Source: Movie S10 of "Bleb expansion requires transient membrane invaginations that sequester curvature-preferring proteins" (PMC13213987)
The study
Blebs are rounded protrusions that form when the plasma membrane detaches locally from the actin cortex and is pushed outward by cytoplasmic pressure. The authors film blebs in several cell lines and ask how membrane shape and membrane proteins are reorganized as blebs form.

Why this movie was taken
It follows two proteins together at a bleb in a live HT1080 cell (human cell line). Green is GFP-FBP17, a cytosolic F-BAR protein that can sense and generate membrane curvature. Magenta is Piezo1-Halo, an integral membrane protein that senses membrane curvature through its trimeric structure. For bleb imaging, HT1080 cells were treated with 200 µM CK666 (an Arp2/3 inhibitor) for at least 1 h. Three panels show the same field: merge (left), green alone (middle), magenta alone (right). The printed clock runs from 0 to 270 s over 28 frames, so about 10 s per frame. Scale bar 2 µm.

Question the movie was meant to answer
Where are FBP17 and Piezo1 found at a bleb, does this change over time, and how do their distributions compare?

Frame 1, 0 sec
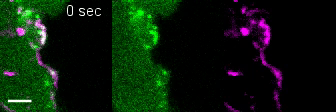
This HT1080 cell holds its plasma membrane against a contractile actin cortex. Where the attachment fails, cytoplasmic pressure pushes the membrane out as a bleb, and in other cells a new cortex then assembles beneath it and myosin pulls it back. Inhibiting Arp2/3 with CK666 removes branched actin and favours blebs over lamellipodia. The two proteins read membrane shape differently: FBP17 is cytosolic and can bind or leave the membrane within seconds, while Piezo1 spans the bilayer and must diffuse or be carried within it. Both favour membrane curved inward toward the cytoplasm, Piezo1 with a preferred radius near 80 nm (PMC9719557). A micrometre-wide bleb is almost flat on that scale, so its dome should offer neither a favoured site, whereas fine folds or tubes could hold both.

Here a small, rounded protrusion about 2 µm across sits at the cell edge, and both proteins are concentrated at its rim. FBP17 forms patches there above its diffuse cytosolic pool, overlapping Piezo1 along much of the outer face. Beside it, partly outside the field, a smooth bleb is filled with cytosolic FBP17 and has no Piezo1 rim. Piezo1 also continues as a thin line along the neighbouring plasma membrane, where FBP17 is sparser; its bright internal spots are probably endosomes or membrane infoldings. The crowded, uneven rim suggests compact, wrinkled membrane, perhaps a retracted bleb, but one frame cannot show whether it is growing or shrinking.

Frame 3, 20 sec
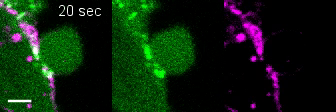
The cell has pushed out a new bleb. Over the first 10 s the old protrusion flattened toward the cell body, supporting the view that it was a retracting bleb. By 20 s a smooth bleb about 4 µm across had emerged beside it, from the notch in the cell edge, so most of its inflation fits within 10 s, as expected for pressure-driven flow after membrane detaches from cortex.

Cytosol carried FBP17 in, filling the bleb evenly, but FBP17 forms no rim on it, so poor binding is likelier than poor delivery. Piezo1 leaves only faint traces on the dome. Along the base, the old Piezo1 line persists except for a short gap, and FBP17 has roughly doubled there, forming patches largely on that line. In this study's companion movies, dye-marked plasma membrane stays behind at the base as a bleb inflates, breaks into spots that gather FBP17, and in Ba/F3 cells is seen by electron microscopy as tubes continuous with the surface. The Piezo1 and FBP17 here therefore probably mark such inward-curved remnants, with cytoplasm flowing between them. Retention there, and dilution by rapidly supplied membrane, could leave the dome poor in Piezo1.

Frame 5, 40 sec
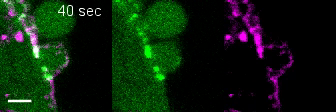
The first bleb has switched from holding its size to retracting, and Piezo1 now outlines its membrane. It shrank only slightly by 30 s, when Piezo1 was still a faint dotted trace; by 40 s it is about 3 µm across, with an uneven, angular Piezo1 rim. A new cortex has probably assembled and begun pulling the membrane in, although actin is not labelled.

Losing roughly half the bleb's apparent surface would crowd Piezo1, lifting a dim rim into view, and wrinkling could give it inward-curved sites. Diffusion through the neck is a poor explanation: Piezo1 moves at about 0.002 µm² per second in other cells (PMC9719557), only some 0.3 µm in 10 s. FBP17 remains mostly cytosolic in the bleb, with only a hint of brightening at the outer edge, so Piezo1 enrichment is seen first here. FBP17's basal patches persist.

Meanwhile a second bleb inflated within 10 s alongside, filled with FBP17 but with no clear Piezo1 rim. This side-by-side contrast ties low Piezo1 to the freshly expanded state and argues against progressive bleaching as the cause.

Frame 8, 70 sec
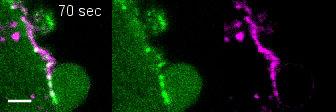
The first bleb has finished retracting and the cell has pushed out a third. By 60 s the first had collapsed into a thick, crooked Piezo1 ridge, where FBP17 forms small patches, consistent with membrane compacted into folds that suit both proteins.

The second bleb kept growing until 50 s, then shrank to about 2 µm by 70 s. FBP17 appeared on its outer face at 60 s and brightened into patches, while Piezo1 stayed faint. This reverses the order at the first bleb, so Piezo1 need not come first. FBP17 probably binds new folds directly from cytosol, whereas Piezo1 depends on what is already in that membrane.

The third bleb inflated after 60 s, with even FBP17 and only a ghostly Piezo1 rim. Along its base, FBP17 rose about 1.7-fold within 10 s on a stretch previously almost bare. It lies on the old Piezo1 line, which has not been diluted and is about a quarter brighter. The line marks the former cell edge, now with cytoplasm on both sides, so it is probably plasma membrane left behind as inward folds or tubes when the surface lifted off, rather than cell edge hidden under the bleb. FBP17 may bind these remnants or help bend them; this movie cannot separate the two.

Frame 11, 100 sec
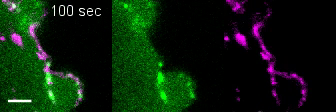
The third bleb has gone from growth to retraction, and its membrane has regained Piezo1. It peaked near 4 µm at 80 s with a barely visible Piezo1 outline. By 90 s it had shrunk slightly and Piezo1 dotted its outer face; by 100 s it was under 3 µm across, with a nearly continuous Piezo1 rim and the first FBP17 patches on its outer side. Piezo1 is therefore seen first here, as at the first bleb. The bleb's visible section halved from 80 to 100 s, so Piezo1 already in the dome is being crowded; because the dimmest Piezo1 falls below the display's cut-off, the rim may seem to rise more steeply than it does. No flow of Piezo1 from the base is seen or needed, although the basal line has dimmed by about a fifth since 70 s. FBP17 persists at the base in two coarse patches that do not follow Piezo1's brightness there.

Meanwhile the second bleb shrank to a patchy FBP17 remnant at 80 s, then a broad new bulge replaced it by 90 s. FBP17's patches blurred into a diffuse cloud and the Piezo1 line broke up there. Probably folded membrane opened out, releasing FBP17 and diluting Piezo1, although displacement out of focus could contribute.

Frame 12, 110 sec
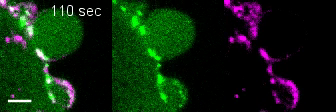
The cell has pushed out a fourth bleb, over 4 µm across, within one 10 s interval, and FBP17 has again gathered at the base rather than on the bleb membrane. The intact Piezo1 line along this edge has split, leaving a gap of about 1 µm through which cytoplasm probably entered. FBP17, almost absent from this edge at 100 s, now forms strong patches on both sides of the gap, closely overlapping the remaining Piezo1. Membrane already holding Piezo1 was therefore not enough to recruit FBP17; inward bending or tubulation of the membrane left behind as the bleb opened is a likelier trigger. The smooth bleb has even cytosolic FBP17 and almost no Piezo1 beyond a faint trail at one shoulder.

The third bleb kept shrinking, and its Piezo1 rim thickened while FBP17 stayed in small outer patches. The neighbouring bulge has crumpled into a mesh of Piezo1, with FBP17 again in patches, so the earlier blurring was reversible, as expected if membrane opens and refolds.

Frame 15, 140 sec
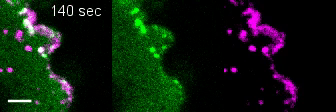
The fourth bleb has gone from a plateau to fast retraction, and its membrane has taken on both proteins. It held its size at 120 s with only a few Piezo1 dots. By 130 s it had shrunk and become angular, with a nearly continuous Piezo1 rim and faint FBP17 on its outer face, so here the two appear together within 10 s resolution. At 140 s, about 2.5 µm across, it has a thick Piezo1 band and small FBP17 patches, probably because cortical pulling wrinkles and crowds the membrane. FBP17 has stayed at the neck throughout.

The third bleb has flattened into the cell edge. FBP17's basal patches faded and are gone by 140 s, along with most of the basal Piezo1, while Piezo1 remains on the outer ridge. The two declining together suggests that the membrane remnants under this bleb were reabsorbed or pinched off, with FBP17 released. Behind the fourth bleb, a curved Piezo1 structure without FBP17 now appears as separate round spots, possibly endosomes or a tubule passing in and out of focus.

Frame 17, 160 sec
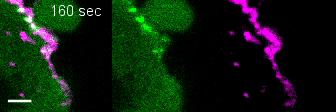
The cell has pushed out a fifth bleb, over 4 µm across, between 150 and 160 s, just beside the fourth. Cytosolic FBP17 fills it evenly, and neither protein forms a rim. As it appeared, the thick Piezo1 ridge alongside straightened and thinned, so unfolding there may have helped supply membrane. The Piezo1 line beneath shows no clear gap, although cytosol has clearly passed it. This is understandable if the line is a row of membrane folds or tubes left at the old edge, too close together to resolve, with cytoplasm passing between them or above and below this plane. The FBP17 patches along this line mostly predate the bleb, from the fourth bleb's neck, but they have spread and brightened modestly, so some recruitment accompanied this opening too.

The fourth bleb has collapsed into a compact Piezo1 ridge. FBP17 on its outer face has weakened, as have its patches on the neck side away from the new bleb. Dense, crumpled membrane therefore need not hold much FBP17. On the older bulge farther along the edge, FBP17 patches were gone by 150 s and Piezo1 dimmed more slowly, consistent with a cytosolic protein dissociating while a membrane protein must spread out or be internalized.

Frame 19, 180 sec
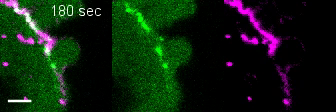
The cell has pushed out a sixth bleb, nearly 3 µm across, between 170 and 180 s, and FBP17 has again marked its base, roughly doubling there. The bleb emerged beside the collapsed fourth bleb, where the thin Piezo1 line was continuous at 170 s and is now open for roughly 1 µm. FBP17 brightened at one lip, over the end of the Piezo1 ridge, and appeared anew at the other, where Piezo1 is scant. That second spot argues against Piezo1 abundance setting FBP17 recruitment and favours bending of the membrane at the base, whether at the lip itself or in small remnants left there. Piezo1 forks at this lip, one arm running onto the bleb's shoulder and the other staying at the base; only specks reach the smooth dome.

The fifth bleb grew until 170 s, then began retracting as faint Piezo1 dots appeared on its membrane. At its base, FBP17 has spread further into an almost continuous chain along the Piezo1 line, about 4 times as bright as the cytosol.

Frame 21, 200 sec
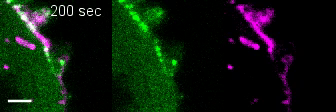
The fifth and sixth blebs are both retracting, and both proteins are returning to their membranes. The fifth shrank sharply by 190 s, when Piezo1 and FBP17 patches appeared together on its outer side. By 200 s it is a compact knob, thick with Piezo1 and with FBP17 strongest toward its outer end, as expected if cortical pulling crowds and folds the membrane. FBP17 persists along its base as a beaded chain.

The sixth bleb is recovering unevenly. Its flank beside the Piezo1 fork gained an FBP17 spot by 190 s, which brightened as the neighbouring Piezo1 thickened into a hook, while the rest of the dome stays nearly bare. Folding probably starts locally, near one side of the neck. The two FBP17 lip patches have become a row of small puncta along the base, reaching past the tapering Piezo1 ridge, so FBP17 again marks a site with little Piezo1. Cytosolic FBP17 in this bleb has dimmed, probably because it has thinned or left focus.

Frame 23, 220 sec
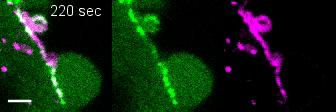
The cell has pushed out a seventh bleb, over 4 µm across, between 210 and 220 s, beside the collapsed sixth. Cytosolic FBP17 fills it evenly, while Piezo1 leaves only stray specks on its outer membrane. Along its base, FBP17 went from nearly absent to a strong beaded chain about 4 µm long, more than doubling within 10 s on a stretch where Piezo1 was already present. This supports bleb opening, not Piezo1 presence, as the trigger. The Piezo1 line beneath also brightened by about half and moved inward by some 0.4 µm, so membrane was gathered along the old edge rather than all drawn into the dome. A chain along the whole base is too long for lip bending alone and fits a row of retained folds or tubes, each a possible bead, with cytoplasm flowing between them. The beads themselves are too small to resolve here.

The sixth bleb crumpled into a Piezo1 knot that closed its gap by 210 s, and its basal FBP17 puncta largely faded. The fifth has become a ring about 1.4 µm across, rimmed by both proteins. Any folding of this rounded membrane must be too fine to resolve here.

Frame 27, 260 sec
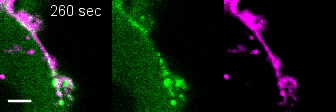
The seventh bleb has retracted, and both proteins have returned to its membrane. It held nearly its full size at 230 s, with one brief FBP17 focus inside, began shrinking by 240 s as Piezo1 dotted its outer membrane, and collapsed to about 2 µm by 250 s. Only then did FBP17 patches appear at its outer corner and within its outline, so Piezo1 is seen about one frame earlier. By 260 s the membrane is a compact knot holding both, probably wrinkled and crowded by cortical pulling. Some FBP17 foci sit inside the Piezo1 rim, perhaps on deep folds or on the bleb's upper or lower surface; overlap is partial.

FBP17's basal chain was brightest as the bleb opened and has faded steadily since, by about a fifth, while the Piezo1 beneath has not declined. FBP17 thus leaves gradually, while the membrane that held it stays.

The fifth bleb's ring crumpled; FBP17 left most of its rim by 240 s and thinned along its base by 260 s, while Piezo1 stayed dense. Compact membrane thus retains Piezo1 longer than FBP17, probably because FBP17 can dissociate: in the study's photobleaching movie, FBP17 at a bleb base recovers within about 10 s, whereas the membrane-embedded caveolin-1 barely does.

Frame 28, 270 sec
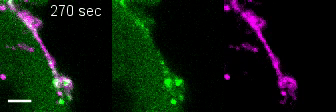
The cell probably has another bleb starting at the far end of this edge while the seventh stays collapsed. Cytosolic FBP17, diffuse outside the old cell border at 260 s, now fills a better-defined stretch there, with only specks of Piezo1 around it. FBP17 has brightened slightly at its base, where the thick Piezo1 patch has thinned and split, probably as folded membrane opened out. Most of this bleb lies outside the field, so its size and exact start are unknown.

The seventh bleb's knot has tightened slightly, keeping a dense Piezo1 band and a few strong FBP17 foci that overlap it only partly. FBP17's basal chain is sparser while the Piezo1 line stays continuous, extending the earlier loss.

Across the movie, smooth expanded blebs are poor in both proteins, and retracting ones regain them. FBP17 comes to the base as each bleb opens and later leaves, whereas Piezo1 usually persists there more steadily. Inward-curved membrane left at the base could hold both proteins, and wrinkling of the retracting dome could do so again, but neither shape is resolved here.

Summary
In this CK666-treated cell, plasma membrane probably loses its hold on the actin cortex, and pressure drives cytoplasm out as a smooth bleb, usually within 10 s. A new cortex, unlabelled here, probably then pulls it back. The cell pushed out seven blebs in view along one edge, first seen by 20, 40, 70, 110, 160, 180 and 220 s; others show partly, including at 0, 90 and 260–270 s. Most began shrinking within 10–30 s and collapsed into crumpled ridges or knots.

Cytosolic FBP17 flowed into each expanding bleb but did not gather on its dome, where Piezo1 was scarce. Instead, FBP17 rose about twofold along the base within one frame of opening (20, 70, 110, 180, 220 s), largely on the Piezo1 line that marks the old cell edge, then faded gradually. As blebs shrank, Piezo1 returned to the rim and FBP17 formed patches on or near it (100, 140, 200, 250–260 s). Piezo1 generally persisted longer at the base and on collapsed membrane.

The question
Both proteins are sparse on smooth, expanded bleb membrane (70, 110, 160, 220 s) and enriched at the base and on retracting membrane (0, 100, 140, 200, 260 s). Their distributions change together over the bleb cycle but overlap only partly. FBP17 is punctate and recruited at opening; Piezo1 is already there, more continuous and persistent, and also marks internal structures without FBP17.

The movie answers location and timing clearly for this cell. It answers why only partly, having no membrane marker. In the study's companion movies, a membrane dye shows plasma membrane left at the base of expanding blebs, and electron microscopy in Ba/F3 cells shows it as tubes continuous with the surface, so retention in such inward-curved remnants is the likeliest reading. A bleb dome is nearly flat at the roughly 80 nm scale Piezo1 prefers (PMC9719557), so lost folds and diluted membrane may matter more than the dome's own outward curve. On retraction, crowding may explain much of Piezo1's return.

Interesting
1. Piezo1 beneath an opening bleb brightened together with FBP17 (70, 220 s; by about a quarter and a half), although at other blebs it split or thinned (110, 180 s). Membrane may fold up where the old edge stays anchored. I am confident of FBP17's recruitment, less of Piezo1's gain. Faster imaging with a membrane dye, and F-BAR mutants unable to bend membrane, would test which comes first.

2. A nearly unbroken Piezo1 line can lie under an inflated bleb (70, 160, 220 s), yet cytoplasm passes. Closely spaced tubes would look like this. The line is clear; its fine structure is not. Volumetric imaging or electron microscopy of this cell type would settle it.

3. Piezo1 was seen on the dome before FBP17 at three blebs (40, 90–100, 240–250 s), together with it at two (130, 190 s), and after it at the second bleb (60–70 s). FBP17 must be seen over bright cytosol, so its arrival may be noticed late, and I am unsure of the order. FBP17's earlier departure (240–270 s) is firmer: in the study's photobleaching movie, basal FBP17 exchanges within about 10 s. Photobleaching Piezo1 beside a neutral membrane protein would show whether it is held there.

